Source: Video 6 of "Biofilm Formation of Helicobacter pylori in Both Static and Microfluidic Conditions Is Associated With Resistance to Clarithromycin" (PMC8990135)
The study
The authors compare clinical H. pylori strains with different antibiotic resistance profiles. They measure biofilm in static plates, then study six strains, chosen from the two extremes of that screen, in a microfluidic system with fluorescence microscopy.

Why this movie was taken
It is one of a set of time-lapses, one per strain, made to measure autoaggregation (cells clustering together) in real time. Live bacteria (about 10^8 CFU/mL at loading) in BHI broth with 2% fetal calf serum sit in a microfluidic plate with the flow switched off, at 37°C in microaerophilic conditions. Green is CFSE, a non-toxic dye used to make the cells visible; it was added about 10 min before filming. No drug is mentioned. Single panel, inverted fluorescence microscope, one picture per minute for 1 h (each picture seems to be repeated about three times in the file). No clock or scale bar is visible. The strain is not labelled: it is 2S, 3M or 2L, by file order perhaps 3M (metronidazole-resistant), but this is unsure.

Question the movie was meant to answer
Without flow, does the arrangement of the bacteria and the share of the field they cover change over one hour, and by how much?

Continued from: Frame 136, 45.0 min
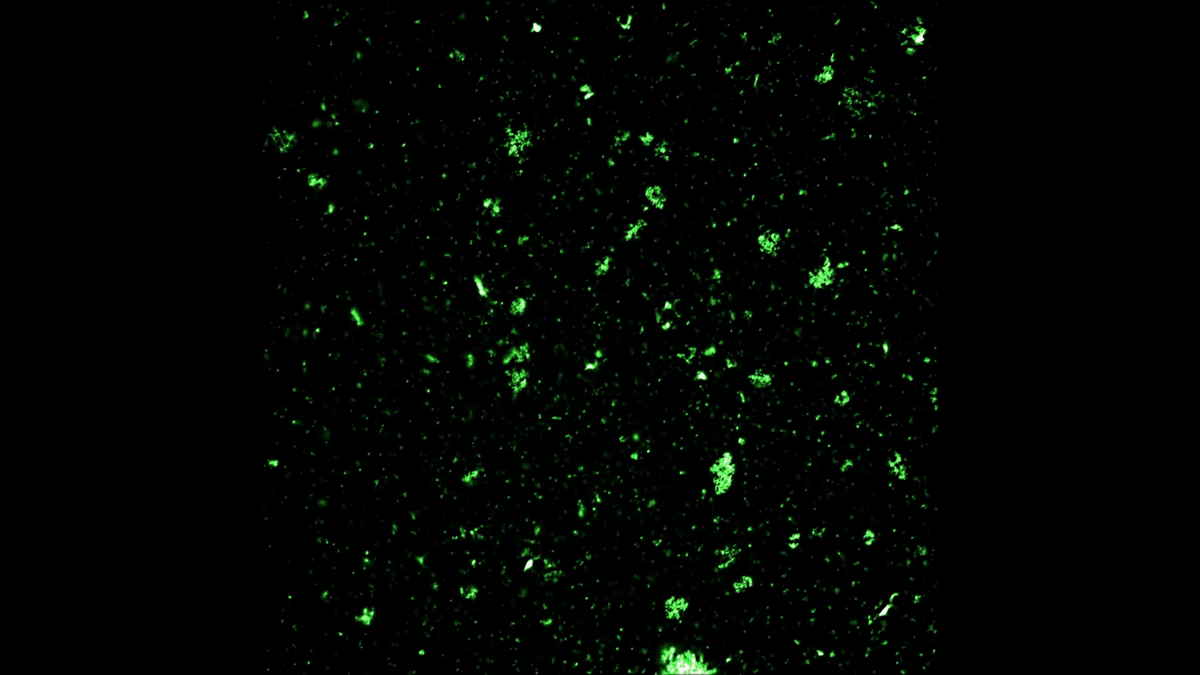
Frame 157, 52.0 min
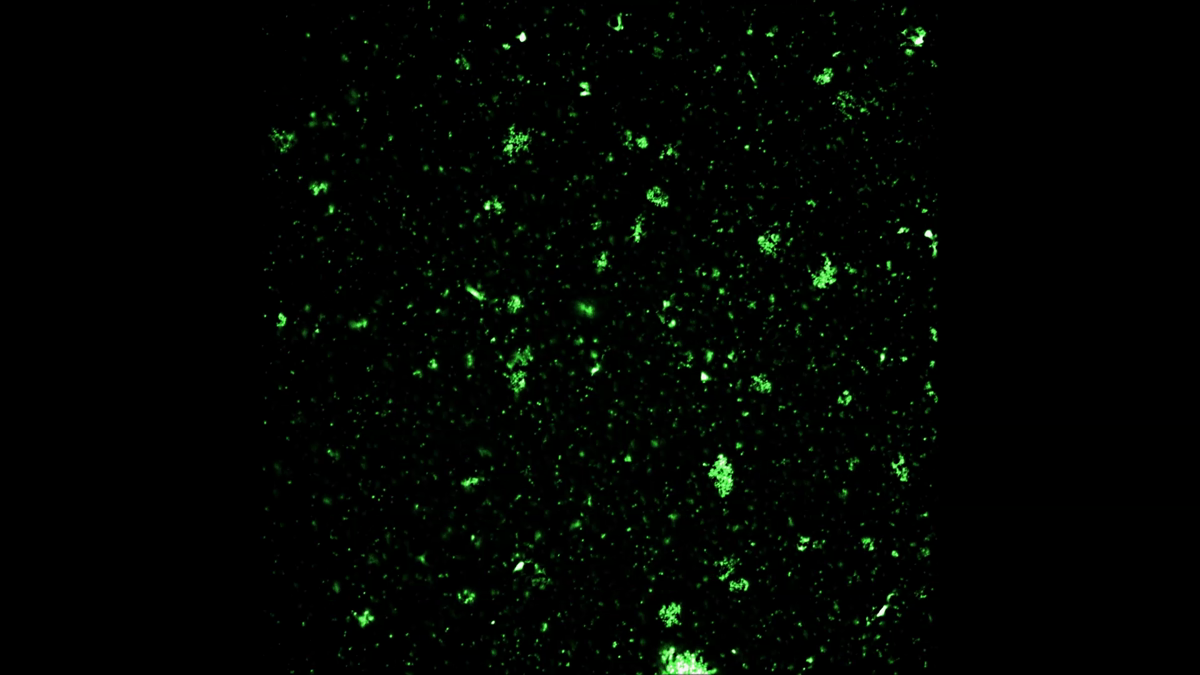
Arrival of clusters has slowed further but not stopped, while dispersed cells still accumulate slightly, lifting lit area from about 3.7 to 3.9% of the field. A diffuse aggregate, absent at 50.7 min, appears at 52 min right of the rod-shaped body and its neighbouring cluster, probably still sinking into focus; a small cluster also appears near the left edge. A very bright body instead comes in from the right edge from about 47 min, so some coverage enters sideways. The compact body seen near the left edge at 44 min turns into a dim blur close to where it was by 47 min, so it probably sank through or tilted out of the focal plane rather than swimming off; not every arrival stays in view.

The dense elongated aggregate and both rod-shaped bodies rotate as units, consistent with strong internal cohesion and weak floor anchorage. The dense aggregate swings one way and then back by up to 30 degrees, out of step with its neighbours, so thermal motion or flagella are likelier drivers than a shared current. Below it, the gap I took as separation narrows again to a speck or two, so loose tethering or passive drift remains possible. To their right, two small groups close up by 47 min and stay adjacent, a possible early contact. The bright body that had crept sideways has almost stopped. The central pair still does not touch.

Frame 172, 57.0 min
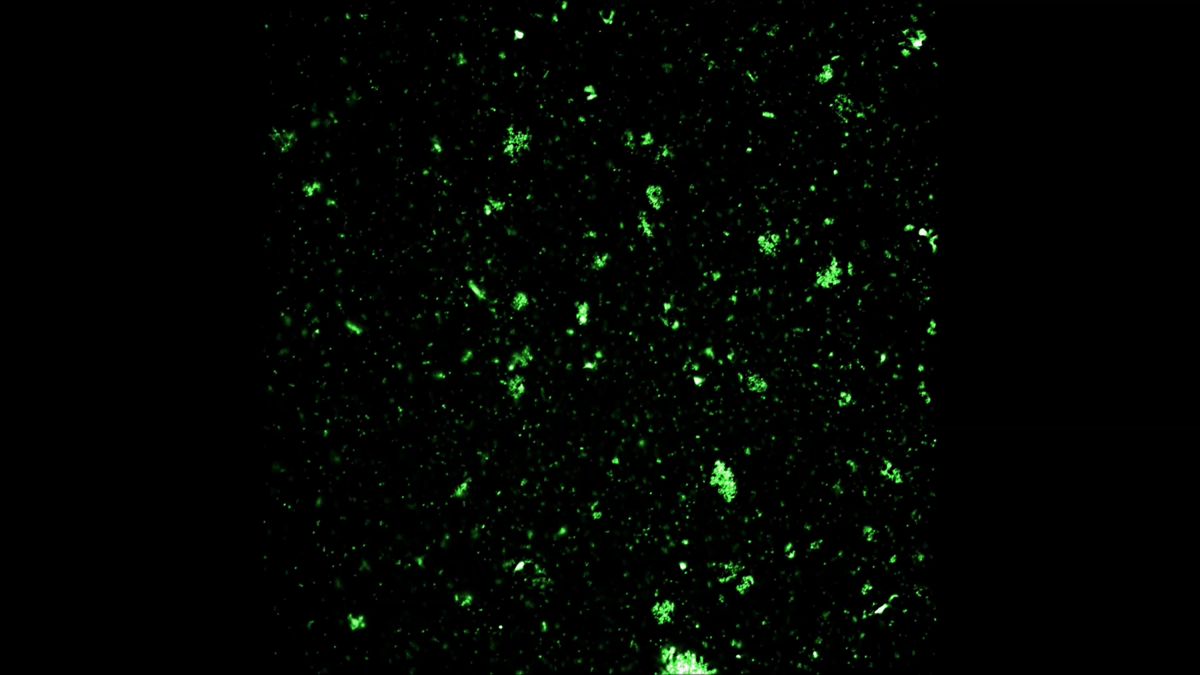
Settling is still delivering aggregates near the end of the hour. The diffuse one right of the rod-shaped body sharpens by about 53.7 min into a compact, bright group, confirming that it was sinking into focus, then turns upright without visibly shedding cells. Smaller groups appear in the upper left and below the centre, and a compact bright body by 57 min above the largest aggregate, after a faint haze there at 56 min. The small cluster near the left edge reported at 52 min fades to a blur in nearly the same place, so it more likely sank slightly below the focal plane than swam away; losing focus there need not mean losing cells.

Floor clusters pivot more than they grow. The dense elongated aggregate swings its long axis over by about 15 degrees as one piece, fitting strong cell-cell cohesion on a weak footing. The two small groups that closed up by 47 min part again after 53 min, leaving a gap about one group wide, so that contact was not lasting. The central pair is now at its widest separation of the hour. Its upper member instead swings close to the ring-shaped cluster above it, leaving a gap narrower than either cluster, without joining. Most surrounding specks are still dispersed.

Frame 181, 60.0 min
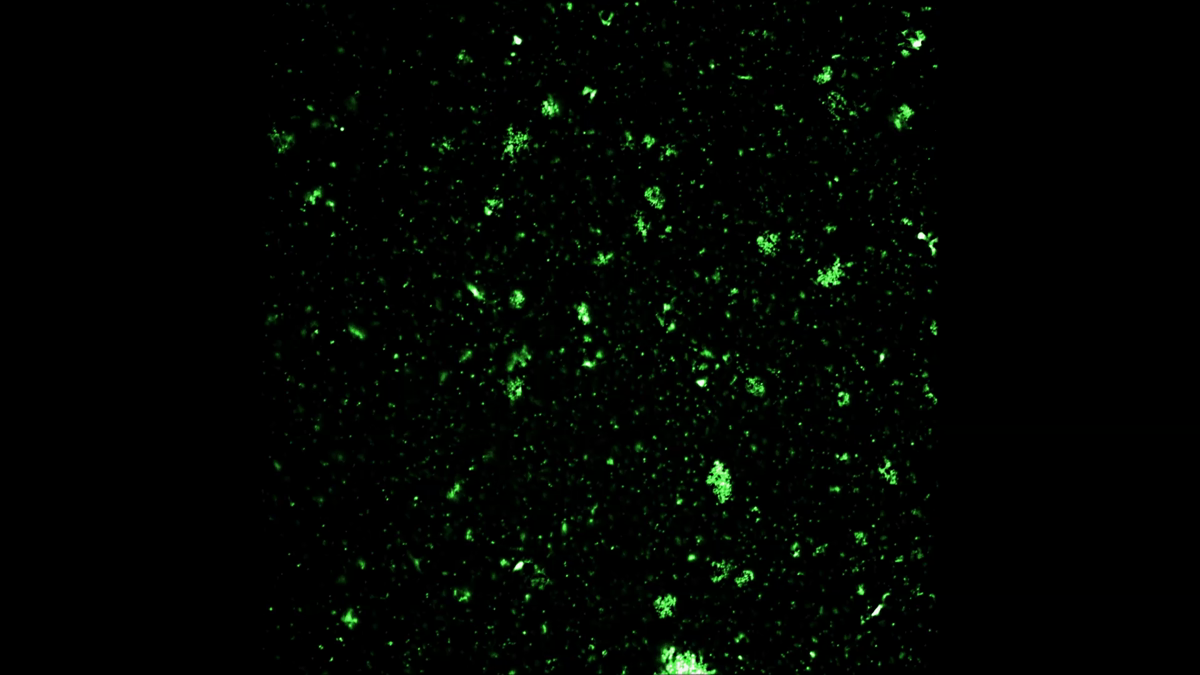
Settling is still adding ready-made aggregates in the last minute, so the system has not reached a steady state. Two compact granular clusters, one right of the large upper-left cluster and one near the upper right edge, are absent at 59 min and present at 60 min, both sizeable. Assembly from neighbouring specks that fast is implausible, and both still have a blurred fringe, as earlier aggregates did while sinking into focus.

Floor groups remain mobile but unfused. The central pair stays well apart, its upper member still close to the ring-shaped cluster above but not joined, and the two small groups that parted after 53 min stay apart. Only the two groups left of centre have kept almost touching since the second landed. The compact body above the largest aggregate stays bright but drifts, so it is not firmly anchored, while a small upper-left cluster opens into separate points.

Over the hour, lit area has roughly tripled, to about 4% of the field, by delivery of both dispersed cells and aggregates, plus some spreading. Clusters and specks rose together, so clusters still hold about half of the lit area, as at the start. This supports cohesion within clusters, but little net clustering on the floor; whether aggregates grew in suspension remains unseen.

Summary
H. pylori cells that already adhere to one another settle through still liquid and collect at the imaged plane, probably the chamber floor, along with many dispersed cells. At 0 min the population is mostly dispersed specks, with about ten granular clusters and one large aggregate at the field edge. By 20 min specks have more than doubled and many clusters have landed, several passing from blur to sharp within one or two minutes. The dense aggregate that lands near 20 min flattens within about 3 min, gaining almost a fifth in footprint without visibly shedding cells, because contacts slip or because a sheet topples. From 31 to 60 min clusters turn, jiggle and change shape, but close neighbours do not clearly fuse. Arrivals are few around 45 min, yet two sizeable clusters appear between 59 and 60 min. Cells therefore hold together within clusters, while many clusters grip the floor weakly. Clusters present from the start keep their area on average, so they do not visibly grow. Division is probably too slow to matter, and motility is unresolved at one picture per minute.

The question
Largely answered for this field. Without flow, sparse specks with few clusters become a denser scatter with about three times as many clusters. Lit area rises from about 1.4% of the field at 0 min to 3.2% at 20 min and 4.0% at 60 min, close to threefold at each brightness threshold tried; two-thirds of the rise is present by 20 min. The pictures at 28, 30 and 32 min are brighter by an imaging fluctuation and should be left out. Clusters hold about half of the lit area at the start and at the end (from about two-fifths to half if the edge aggregate is excluded), so the rise is mainly delivery to this plane and does not by itself measure autoaggregation. One field, with the strain uncertain, cannot support a comparison with antibiotic resistance; two sibling recordings measured the same way rose about 1.4-fold and threefold.

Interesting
First, meetings on the floor rarely last. Three pairs of groups come within a speck or two and part again, while one pair left of centre stays almost touching from 32 to 60 min and tends to shift together, perhaps tethered. The central pair never touches, so it is no test of adhesion. Cells on cluster surfaces may be less adhesive than those inside, or contact may be too brief; I am fairly sure of the non-fusion, unsure of the cause. Mixing populations labelled with two dyes, before or after clustering, would show when cells can still join.

Second, clusters differ in shape after landing. The dense aggregate keeps its outline from 24 to 60 min, while the upper-right cluster spreads thin within about 6 min with little change in total fluorescence. Cohesion could differ, but one group went from granular to band and back, so tilting sheets can mimic loosening. Confidence is moderate. Confocal stacks would separate the two; proteinase K or an alpA/alpB mutant would be a better test of cohesion than DNase, which did not block aggregation in a laboratory strain (PMC13393416).

Third, several clusters pivot to and fro as units and out of step with their neighbours, suggesting strong cell-cell contacts, weak anchorage and random driving, by thermal motion or flagella, rather than a shared current. One bright body and its loose partner are the exception, creeping steadily a quarter of the field's width before stopping near 50 min; the cause is unknown. Faster imaging with tracer beads and a non-motile mutant could separate these, and stepped flow could measure anchorage.

